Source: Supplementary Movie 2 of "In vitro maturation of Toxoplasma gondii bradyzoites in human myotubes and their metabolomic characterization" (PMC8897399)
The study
The authors test whether KD3, an immortalized human skeletal muscle cell line, can serve as a host for long-term culture of T. gondii tissue cysts. Myoblasts are grown to about 70% confluency and switched to low-serum differentiation medium (2% horse serum, insulin, transferrin, selenite) for 5 to 7 days to form myotubes.

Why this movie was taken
It is one of two similar movies that belong to the basic description of the differentiated host cells, before the infection experiments. It is a single greyscale panel of live cells with no fluorescent marker visible; it looks like transmitted light, but the imaging mode is not stated. The movie is cited with the uninfected cells; no infection or drug is mentioned for it. It is shown in real time; the frame interval is not given and no clock is printed. 63 frames. Scale bar 20 µm.

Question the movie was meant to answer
What do the living myotubes do over time in culture: does anything in the field change or stay still, where, and with what timing?

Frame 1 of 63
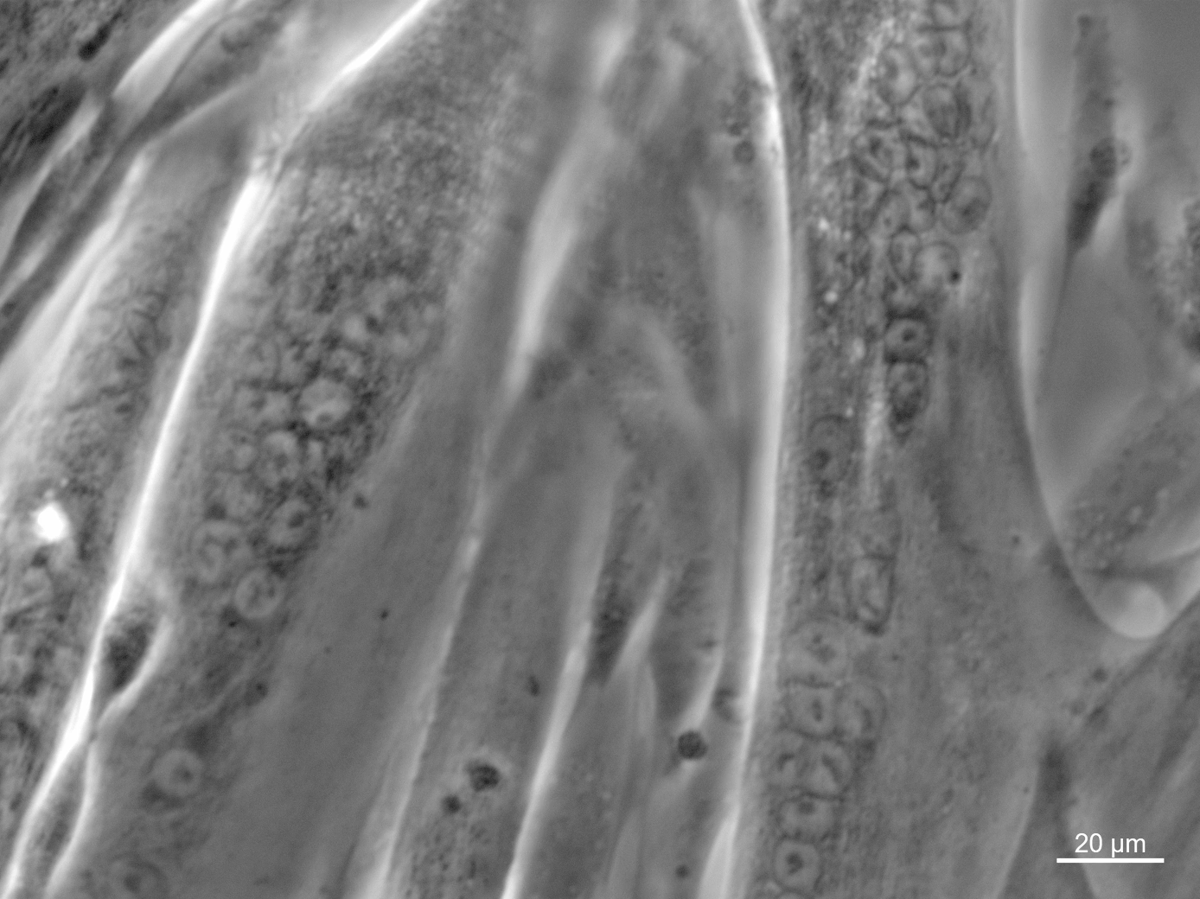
KD3 myoblasts have fused here into myotubes, long syncytia in which many nuclei share one cytoplasm. Low-serum medium drives this: the cells leave the cell cycle, switch on the muscle programme, align and merge their membranes, then build sarcomeres, sarcoplasmic reticulum and the coupling between membrane voltage and calcium release. The frame supports the fusion step directly. Two broad myotubes each hold a dozen or more rounded nuclei with dark nucleoli, packed into clusters and files and not yet spread out along the periphery as in mature fibres. Granular cytoplasm around these nuclei is probably rich in mitochondria, vesicles and other organelles, while the smoother flanks may be where myofibrils are accumulating; I cannot make out clear cross-striations, so sarcomere assembly is not shown. Slender spindle-shaped cells wedged between the myotubes are probably unfused myoblasts, and the myotubes lie roughly parallel, as aligned fusion would produce.

The real-time recording can test whether this machinery works. In other cultures, myotubes with mature excitation-contraction coupling often twitch spontaneously, shortening along their axis and dragging nuclei and neighbours with them. A single frame cannot tell rest from contraction, so the nuclear files and myotube borders serve here as the starting reference.

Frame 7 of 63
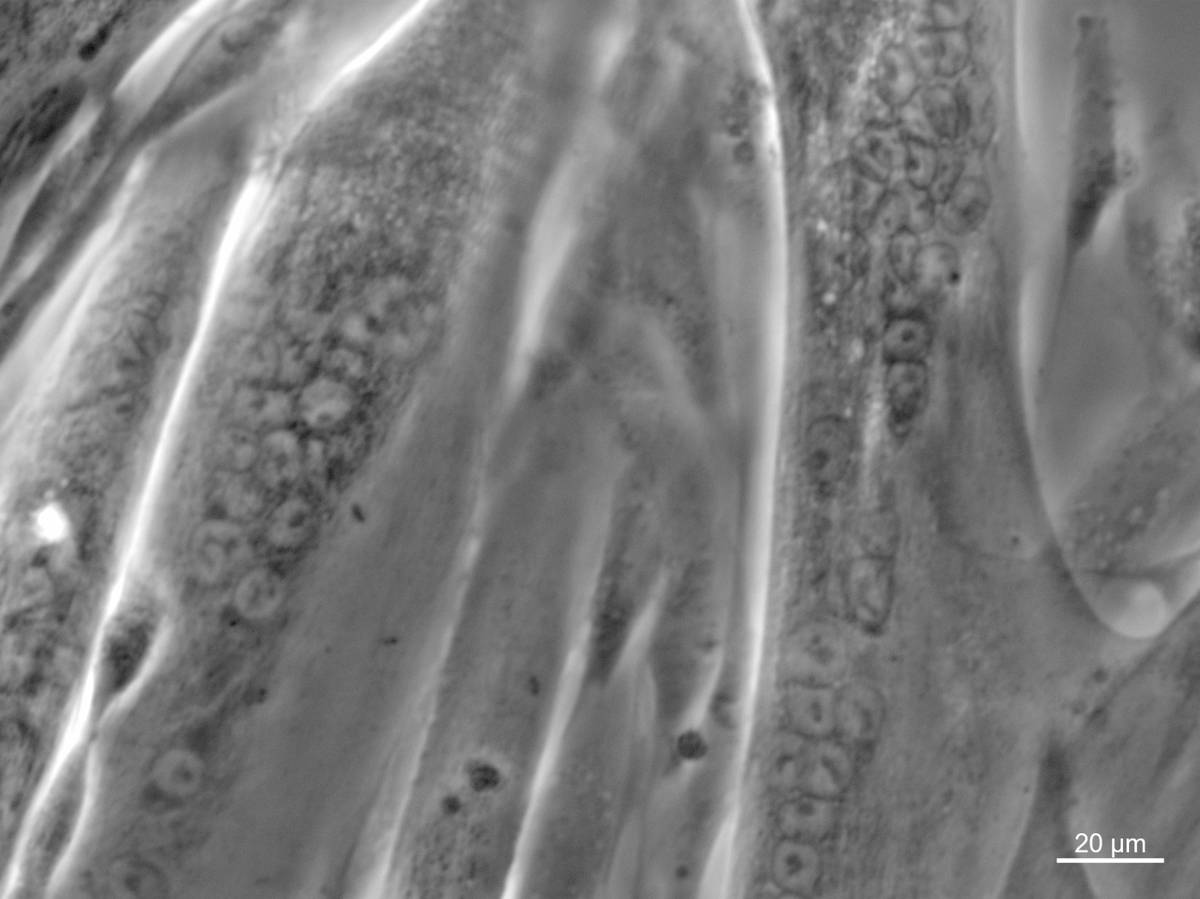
The right myotube probably twitches at the end of this interval. Through frame 5 it is nearly still, apart from about 0.2 µm of inward settling just after frame 1. Its left border, which bows into the cell, then moves outward in two steps, by about 0.3 µm at frame 6 and 0.75 µm by frame 7. The bright granules follow by about 0.45 µm and the paired central nuclei by about 0.25 µm, so the displacement fades across the syncytium. A bowed edge straightens when tension rises along its length, so sudden shortening of this myotube, partly out of view, would explain the direction.

The left myotube moves in the same two frames. Above its nuclei, two regions of granular cytoplasm some 38 µm apart draw about 0.5 µm closer along the axis. That is axial shortening of roughly 1%, as actomyosin contraction would produce. The cells between the myotubes stay still, which rules out a jolt of the stage. Clear striations are not required for this: in fly muscle, immature myofibrils twitch before they become striated [PMC5399620].

The particles over the left myotube and the rounded body beside the far-right slender cell drift 2 to 5 µm, probably loose material in moving medium.

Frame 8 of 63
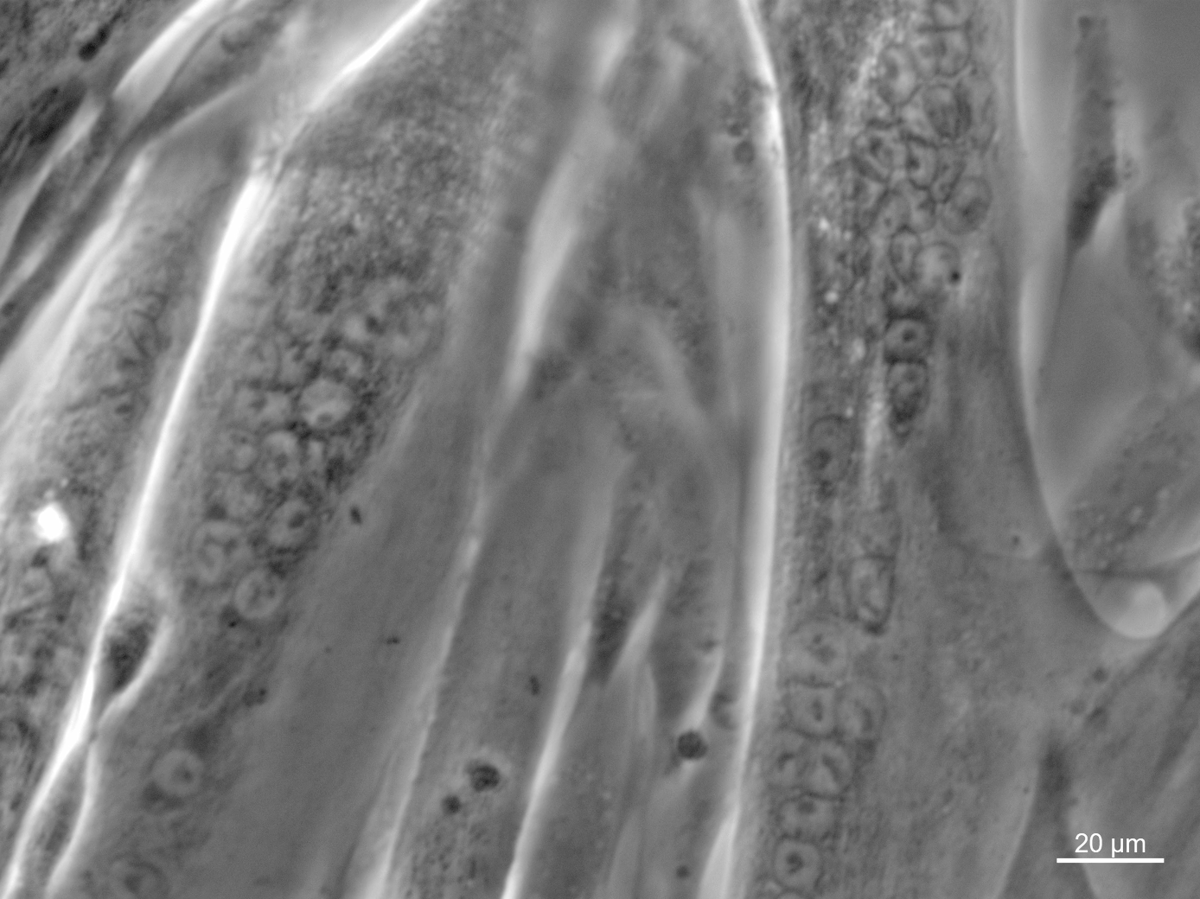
Both myotubes recoil from their first twitch. In this single step the right myotube's left border springs back toward its nuclei by about 0.6 µm, covering most of the preceding outward movement, and the bright granules and isolated nucleus follow by about 0.3 µm. In the left myotube, the granular regions that had drawn together separate again at the same moment. The inward step is therefore a return toward the resting shape and needs no new pull.

Probably calcium falls, cross-bridges detach, and the stretched cortex, adhesions and internal scaffold restore the shape. Nothing here reports calcium, so that part is inference. The right border stays about 0.15 µm short of its earlier position, which fits a slower viscous component of the recoil. A rise over two frames and a return within about one is brief for migration or creep and fits a muscle twitch better. The slender cells between the myotubes do not move, so the force does not come from the visible part of those cells.

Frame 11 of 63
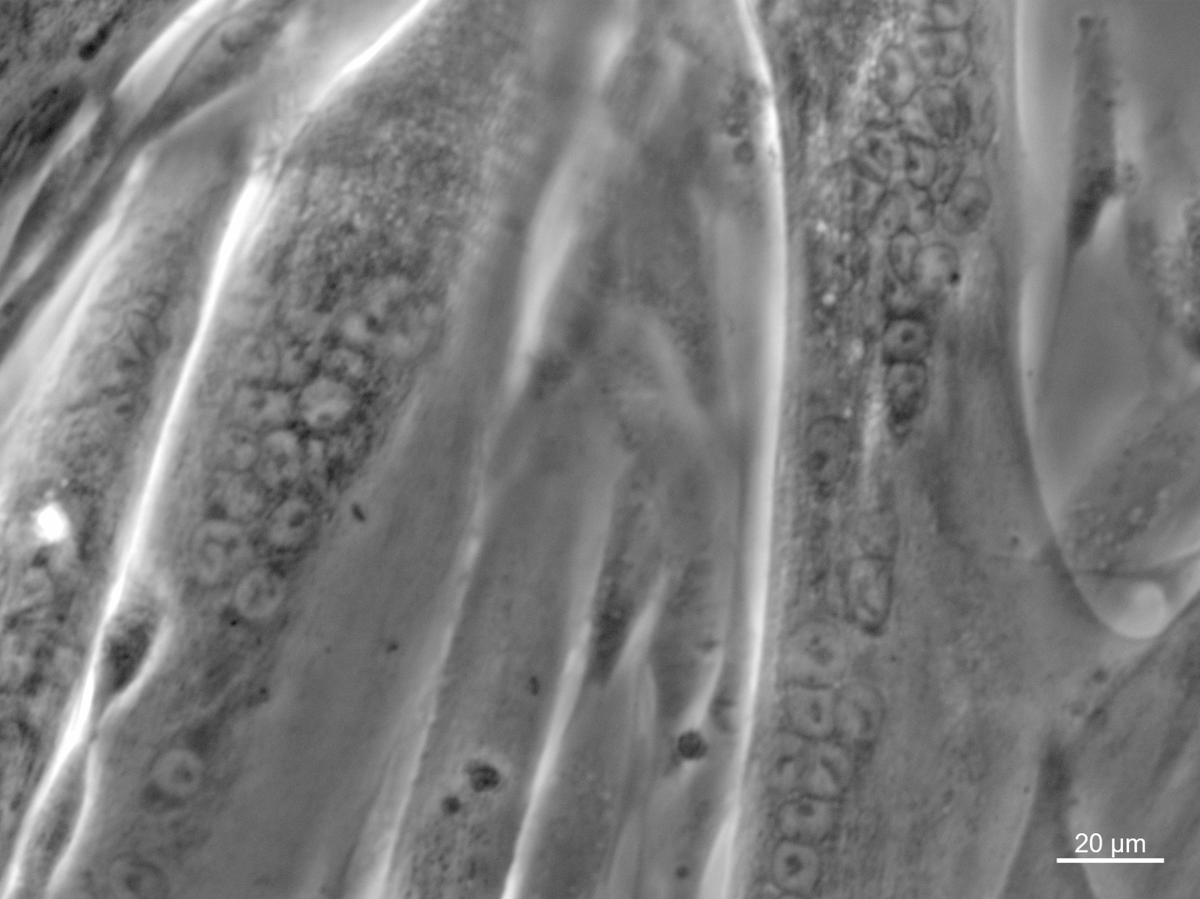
The two myotubes twitch together a second time. At frame 9 they lie close to their resting shape. The right myotube's left border starts outward at frame 10 and by frame 11 has moved about 0.8 µm, slightly further than before. The bright granules follow by about 0.45 µm and the paired central nuclei by about 0.25 µm. The lower nuclei also slide about 0.3 µm along the axis toward the lower end, so the displacement has a lengthwise part; the portion that shortens may lie beyond the field in that direction.

In the left myotube the upper granular regions again draw about 0.5 µm closer along the axis, and the nuclei below them are carried about 0.1 µm toward that site. Repetition of one spatial pattern in two syncytia favours spontaneous contraction over a chance pull. Known human myotubes grown from stem cells also contract and release calcium spontaneously [PMC5760720], but the trigger is not visible here. The loose particles over the left myotube keep drifting and tumbling.

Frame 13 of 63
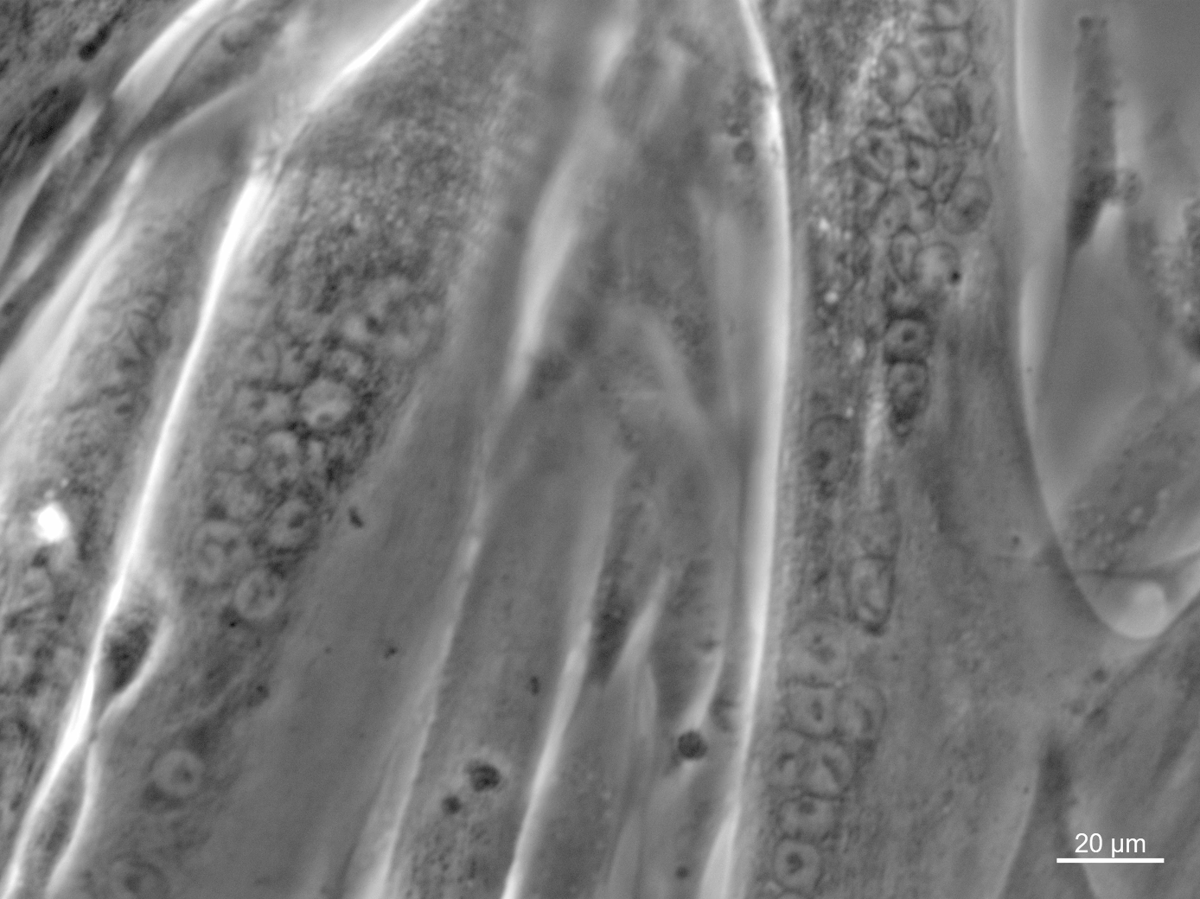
The second twitch is held for one frame and then relaxes. At frame 12 the right myotube's left border is still almost fully displaced, only about 0.05 µm short of its peak. By frame 13 it has moved back inward by about 0.6 µm, with the bright granules following by about 0.35 µm and the central nuclei by about 0.2 µm. The left myotube's granular regions hold and separate with the same timing.

The short plateau suggests that force was kept up, or renewed, before the cross-bridges let go. The first twitch had no such plateau, so activation probably lasts for different times in different events. The shared timing in two myotubes points to a common drive: electrical coupling, a link by fusion outside the field, or a pull through attachments out of view. The dark bodies beside the right myotube move far less than its border, so they do not look like the source. The rounded body by the far-right cell is distinct again, after sliding a further micrometre or so.

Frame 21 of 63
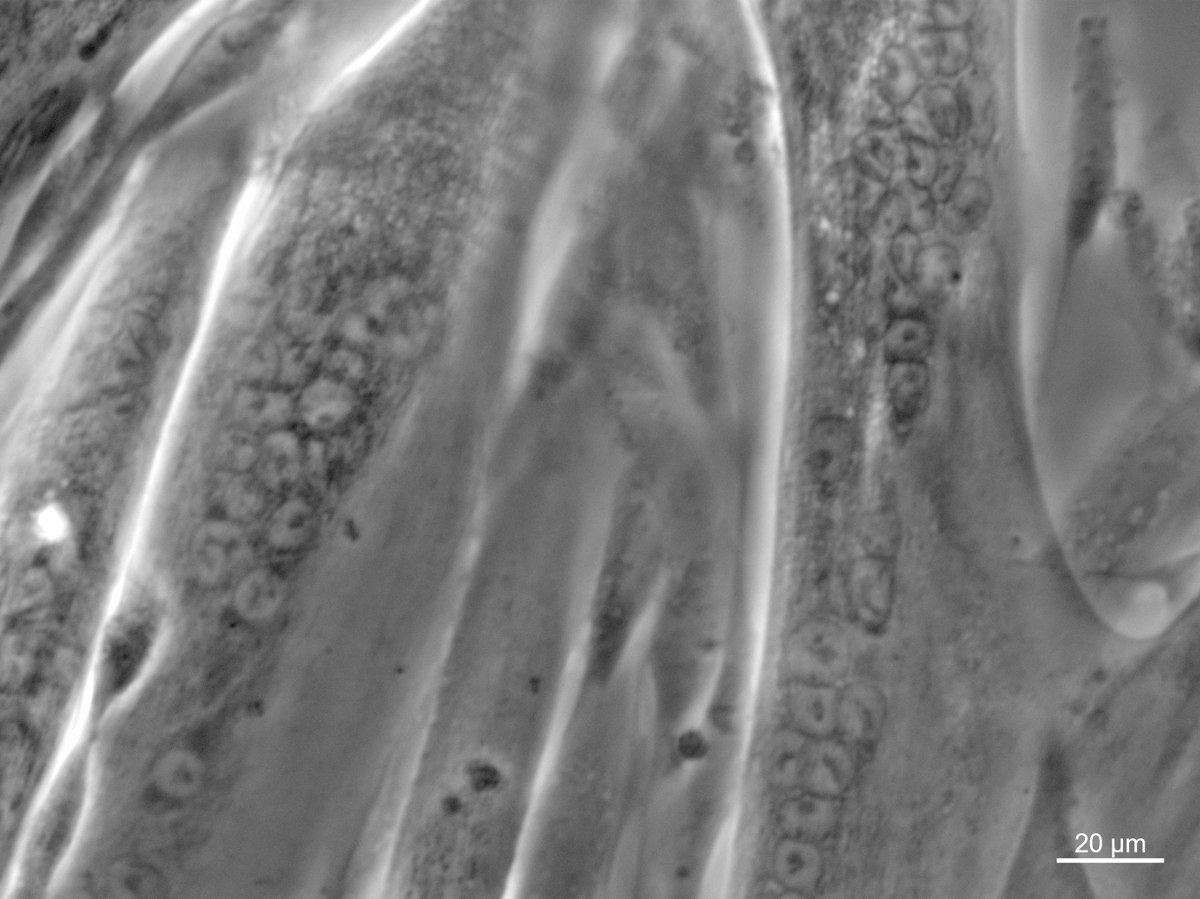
The myotubes twitch once more in the middle of this interval and are otherwise at rest. At frame 17 the right myotube's left border moves outward by about 0.5 µm for a single frame, the bright granules follow by about 0.25 µm, and all are back by frame 18. In the same frame the left myotube shortens by about 0.25 µm between its upper granular regions. This event is clearly smaller than the previous two, and smaller in both myotubes alike, so the strength of the shared drive varies. Afterward the border creeps inward by less than 0.1 µm, probably slow viscous recovery with a little stage drift.

Beside the far-right slender cell, the rounded, granular body slides about 3 µm toward the cell's lower end while both ends of the cell itself keep their places. It has moved steadily in this direction from the start, at about 0.3 µm per frame and without following the twitches. It is therefore probably debris or a detached cell in moving medium, and the slender cell is not contracting. The loose particles over the left myotube drift the same way.

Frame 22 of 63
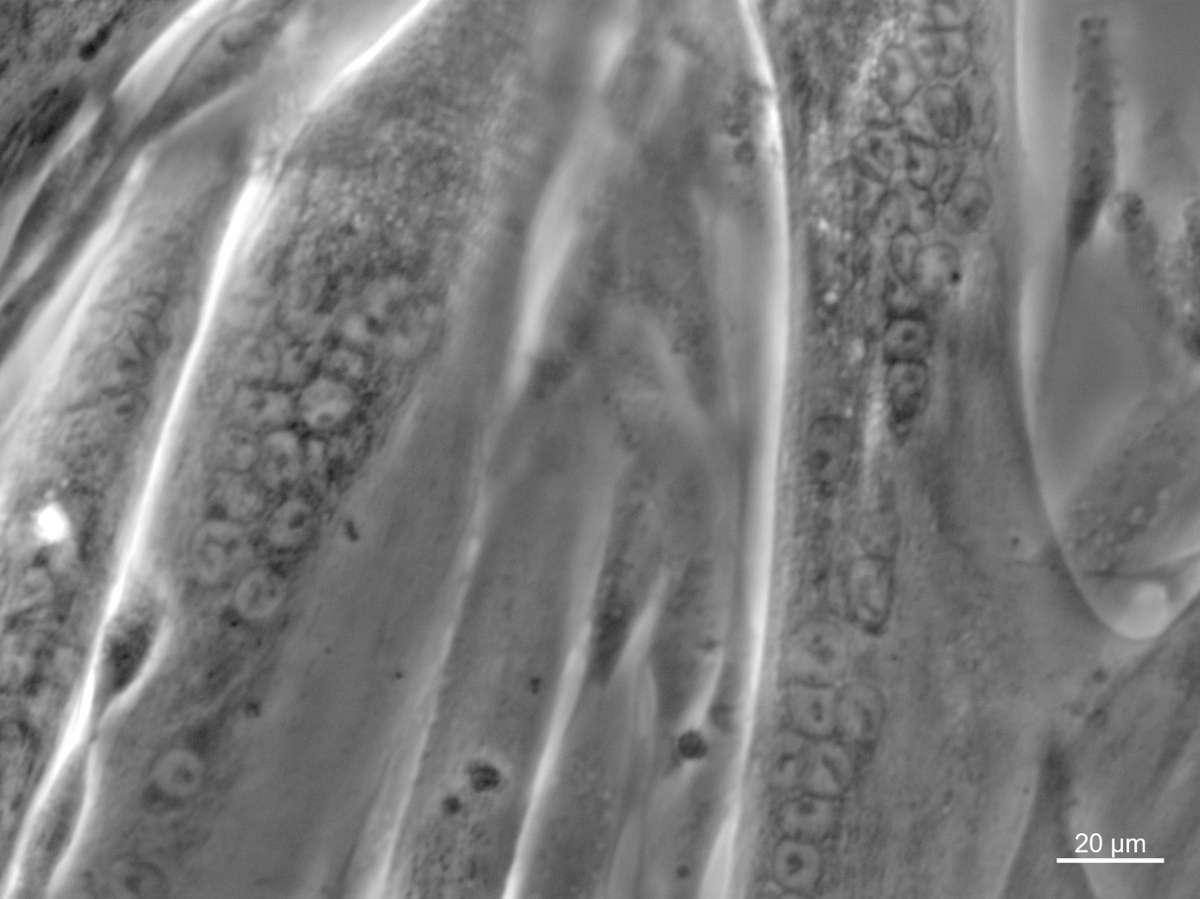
A small twitch passes through both myotubes. Within one frame step the right myotube's left border moves outward by about 0.4 µm, the bright granules follow by about 0.25 µm, and the paired central nuclei by about 0.15 µm. The left myotube shortens at the same moment, by about 0.2 µm between its upper granular regions. The border had been in its resting, inward position for the preceding four frames, so this movement is an onset of contraction and not release of a held pull.

Its size matches the event at frame 17 and is about half that of the first two. An action potential that activates a whole fibre would be expected to give more uniform twitches. Graded sizes could mean that calcium release recruits a varying length of each myotube, or that the frames catch the twitch at different points on its rise and fall. The cells between the myotubes stay still. The body beside the far-right slender cell moves about half a micrometre at most, in its earlier direction.

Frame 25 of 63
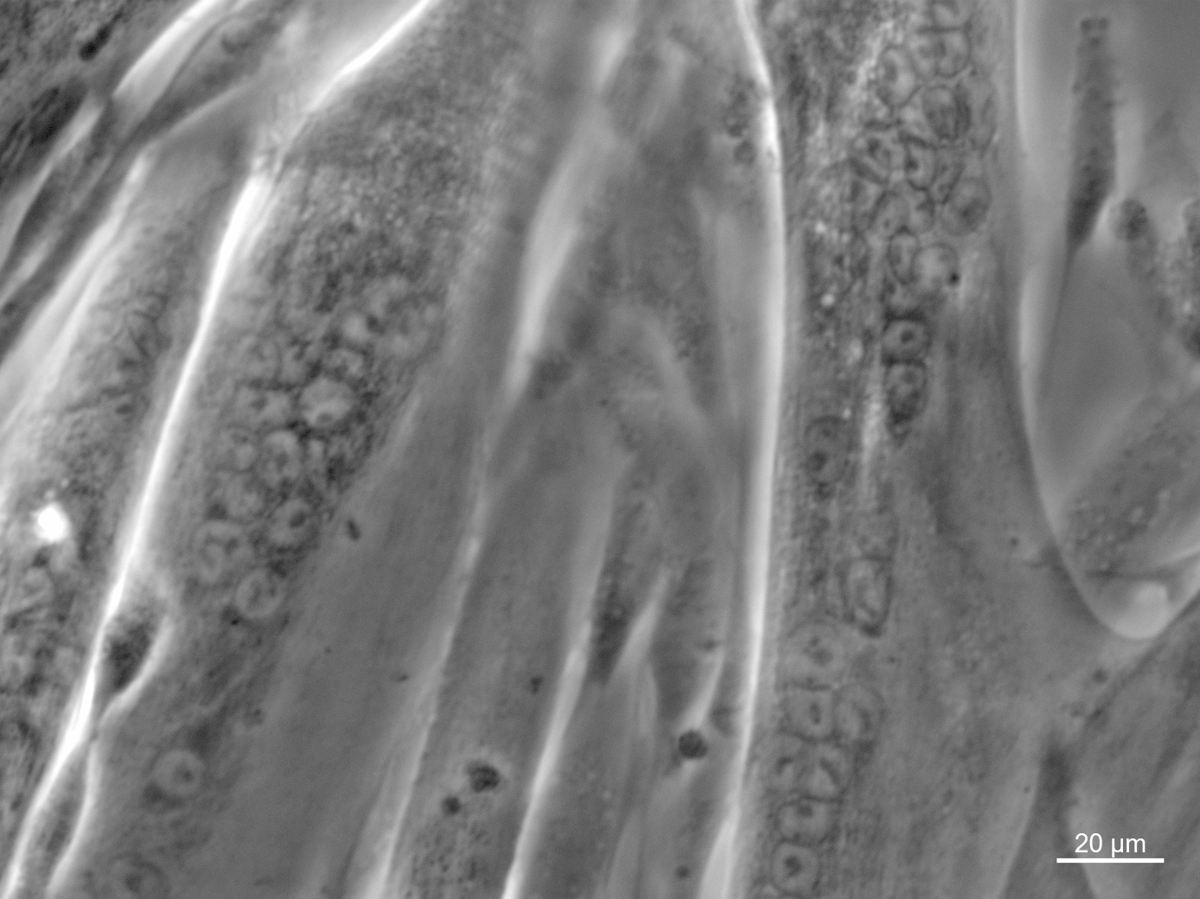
The myotubes give their strongest twitch so far. After the small event the right border returns at frame 23 and rests at frame 24. By frame 25 it has moved outward by about 1.2 µm in a single step. The bright granules follow by about 0.75 µm, the paired central nuclei by about 0.5 µm, and the lower nuclei slide 0.5 to 0.6 µm toward the lower end. The opposite border moves as well, by about 0.3 to 0.35 µm toward the myotube's centre where it curves around the neighbouring cleft. The whole visible width is thus displaced, most at the bowed flank.

In the left myotube the two upper granular regions draw nearly 0.9 µm closer, over 2% of their separation, and the nuclei below are pulled about 0.2 µm toward them. This is clear axial shortening, and it strengthens the reading of a coordinated twitch driven by actomyosin. Whether calcium release triggered it cannot be seen. Beside the far-right slender cell, the rounded body slides another micrometre or more, with no change of pace at the twitch.

